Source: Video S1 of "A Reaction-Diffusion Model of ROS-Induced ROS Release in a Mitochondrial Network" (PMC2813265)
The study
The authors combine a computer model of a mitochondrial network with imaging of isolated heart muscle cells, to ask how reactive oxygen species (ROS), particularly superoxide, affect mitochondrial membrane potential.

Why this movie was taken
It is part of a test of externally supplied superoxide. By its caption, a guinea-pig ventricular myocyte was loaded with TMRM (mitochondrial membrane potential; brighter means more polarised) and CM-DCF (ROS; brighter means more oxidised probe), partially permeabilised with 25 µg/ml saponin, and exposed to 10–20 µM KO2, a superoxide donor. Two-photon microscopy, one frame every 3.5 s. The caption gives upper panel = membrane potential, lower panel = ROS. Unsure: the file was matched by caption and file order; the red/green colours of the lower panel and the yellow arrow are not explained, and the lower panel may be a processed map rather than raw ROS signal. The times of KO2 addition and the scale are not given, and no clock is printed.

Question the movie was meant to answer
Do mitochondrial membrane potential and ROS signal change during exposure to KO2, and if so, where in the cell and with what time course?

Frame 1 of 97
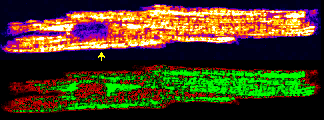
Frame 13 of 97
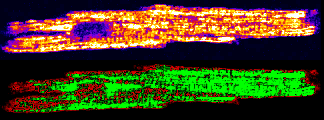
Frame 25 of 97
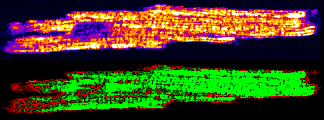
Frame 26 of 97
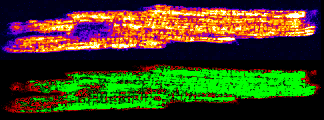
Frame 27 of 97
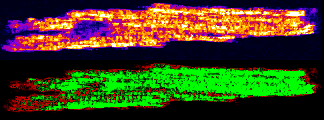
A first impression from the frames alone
Mitochondria with the strongest oxidised-probe signal keep their voltage, while those with the weakest signal fail first. In the frames, the far half and upper rows fill the top of the CM-DCF map within about two minutes yet retain most of their TMRM. The tips stay in the weak class and lose TMRM in steps. A simple local ROS-threshold trigger predicts the opposite order. Inference: failing mitochondria may respire or retain probe poorly, strong CM-DCF may need an intact potential or matrix, or the tips may fail through permeabilisation rather than oxidation. Baseline loading and optical thickness could also produce the inverse pattern.

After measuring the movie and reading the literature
Focus shifts blur a heart-cell voltage–ROS pattern
In the one superoxide-treated heart cell that could be tested, tips and lower edge lose the voltage dye most, but their ROS dye rises and falls with it and in step with changes in the imaged structure elsewhere in the cell, so the movie does not show that more oxidised mitochondria are protected.

What could not be tested comes first. One cell is available, with no focus marker, raw data or saponin-only control, and 91% of the far half ends clipped in the probe channel. The cause of the net voltage-dye loss is therefore inferred.

The reader's regional description is mostly right. The far half keeps about 0.7 of its TMRM and the tips about 0.2; starting probe signal and retained TMRM correlate at 0.47. It is not a rule: of the four regions that fail most, three start dim and one, the lower strip, starts bright and still falls to about 0.2. At matched bright starting signal it keeps 0.27 against 0.73 in the far half. Starting probe signal and position predict loss about equally well, and each adds to the other.

The two dyes in tips and strip move together, at zero lag, with correlations of 0.85-0.92 and near-proportional size. Opposite ends of the cell fluctuate in step, and lost probe signal partly returns, which leaked oxidised dye should not do. A separate test points the same way: the fine texture of the far-right interior, corrected for brightness and position, leaves its starting pattern and partly returns in step with tip TMRM (0.75, outside its time-shift null). I infer that the imaged plane shifts.

Three results weaken this. The nucleus does not follow the edges. A sharpness index gives no clear signal. The lower side fails more than the upper side, even away from the edge, so thin edges alone do not explain the pattern. Real depolarisation with probe loss probably lies beneath, and how much is optical is unknown.

One result favours the reader. In matched dim pixels, the probe rose 2-5 units in tips and strip but 29-50 elsewhere in cytoplasm. Tip TMRM was already falling, and the probe-to-TMRM ratio rose there too, so the missing rise cannot be read as missing oxidation.

No independent cell repeats the pattern. Video S2 is very probably the same cell; its dim left end fails first, but the relation is absent or negative until late. The other two movies show no ROS panel. The source paper's Fig. 5A already shows the right side keeping both dyes and the left losing both, and assigns joint loss at 30 uM to permeability transition. Its model is triggered by cytoplasmic superoxide, so a matrix probe in another order is no direct contradiction.

Verdict: a real regional pattern in one cell, but its reading as 'oxidised mitochondria survive' rests on signals confounded by plane shift, clipping and joint dye loss.

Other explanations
1. Real edge- and lower-side-first injury (saponin, KO2 access, or PTP) as the main cause of both the net loss and fluctuations (18%). For: large net loss; dim left end fails first again at 30 uM; the paper attributes joint dye loss at 30 uM to PTP. Against: leaked oxidised probe should not return, yet tip DCF rises from 72 to 93 between frames 45 and 55; distant interior texture changes in step. Untested: no saponin-only movie.

2. Polarised mitochondria make or keep more matrix ROS/probe (7%). For: starting DCF vs TMRM rho 0.67; partial DCF weight 0.36-0.52. Against: bright lower strip fails; mitochondrial density and section thickness predict the same starting correlation.

3. Matrix oxidation protects, or tips fail without oxidation (under 5%). For: little DCF rise in matched dim tips. Against: no positive relation in S2 before the late frames, negative for x>110.

4. TMRM bleed-through to green (under 3%). Against: in nucleus and upper left DCF rises while TMRM is flat or falls.

5. Bleaching or display scaling alone (under 3%). Against: regional differences and recoveries.

The clash with a ROS threshold is also weaker than stated: the model's IMAC is activated by cytoplasmic superoxide, while this probe is read as matrix ROS.

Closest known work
Nearest: PMC2813265, the source paper (opened, passages and Figs 5, 6). Same experiment and apparently same cell; shows joint TMRM and CM-DCF loss on the left at 30 uM. Left over here: the region-by-region order at 10-20 uM, the bright-strip exception, and the focus warning. These qualify one movie and are not new biology.

PMC9852550 (opened, passages): neonatal monolayers; matrix oxidation by GSSG:GSH sensing rises with transient depolarisation, opposite in sign to the reader's pattern, with a better sensor.
PMC7519669 (opened, passages): model in which partly depolarised neighbours have low matrix superoxide, so the two need not coincide.
PMC4151091 (opened, passages): mitochondrial clusters from TMRE alone.
PMC9329753 (opened, passages): limits of DCF, including poor reaction with superoxide; hepatocytes and cell-free.
PMC3433441, PMC7077512: search listing only, not opened.

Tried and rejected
- Green/red as categories: rejected; read as one intensity scale.
- S2 as a replicate: rejected, probably the same cell.
- 'Edge position matters more than starting DCF': dropped; R2 is equal (0.19 vs 0.20) and both contribute.
- Thin edge alone: insufficient; top edge falls less and the lower interior falls too.
- Nuclear TMRM as focus marker: failed. Sharpness index: null or marginal. Texture similarity: positive.
- F/F0 rates: not possible (offset unknown, clipping).
- Searches for a within-cell ranking of DCF against time of depolarisation: none found.

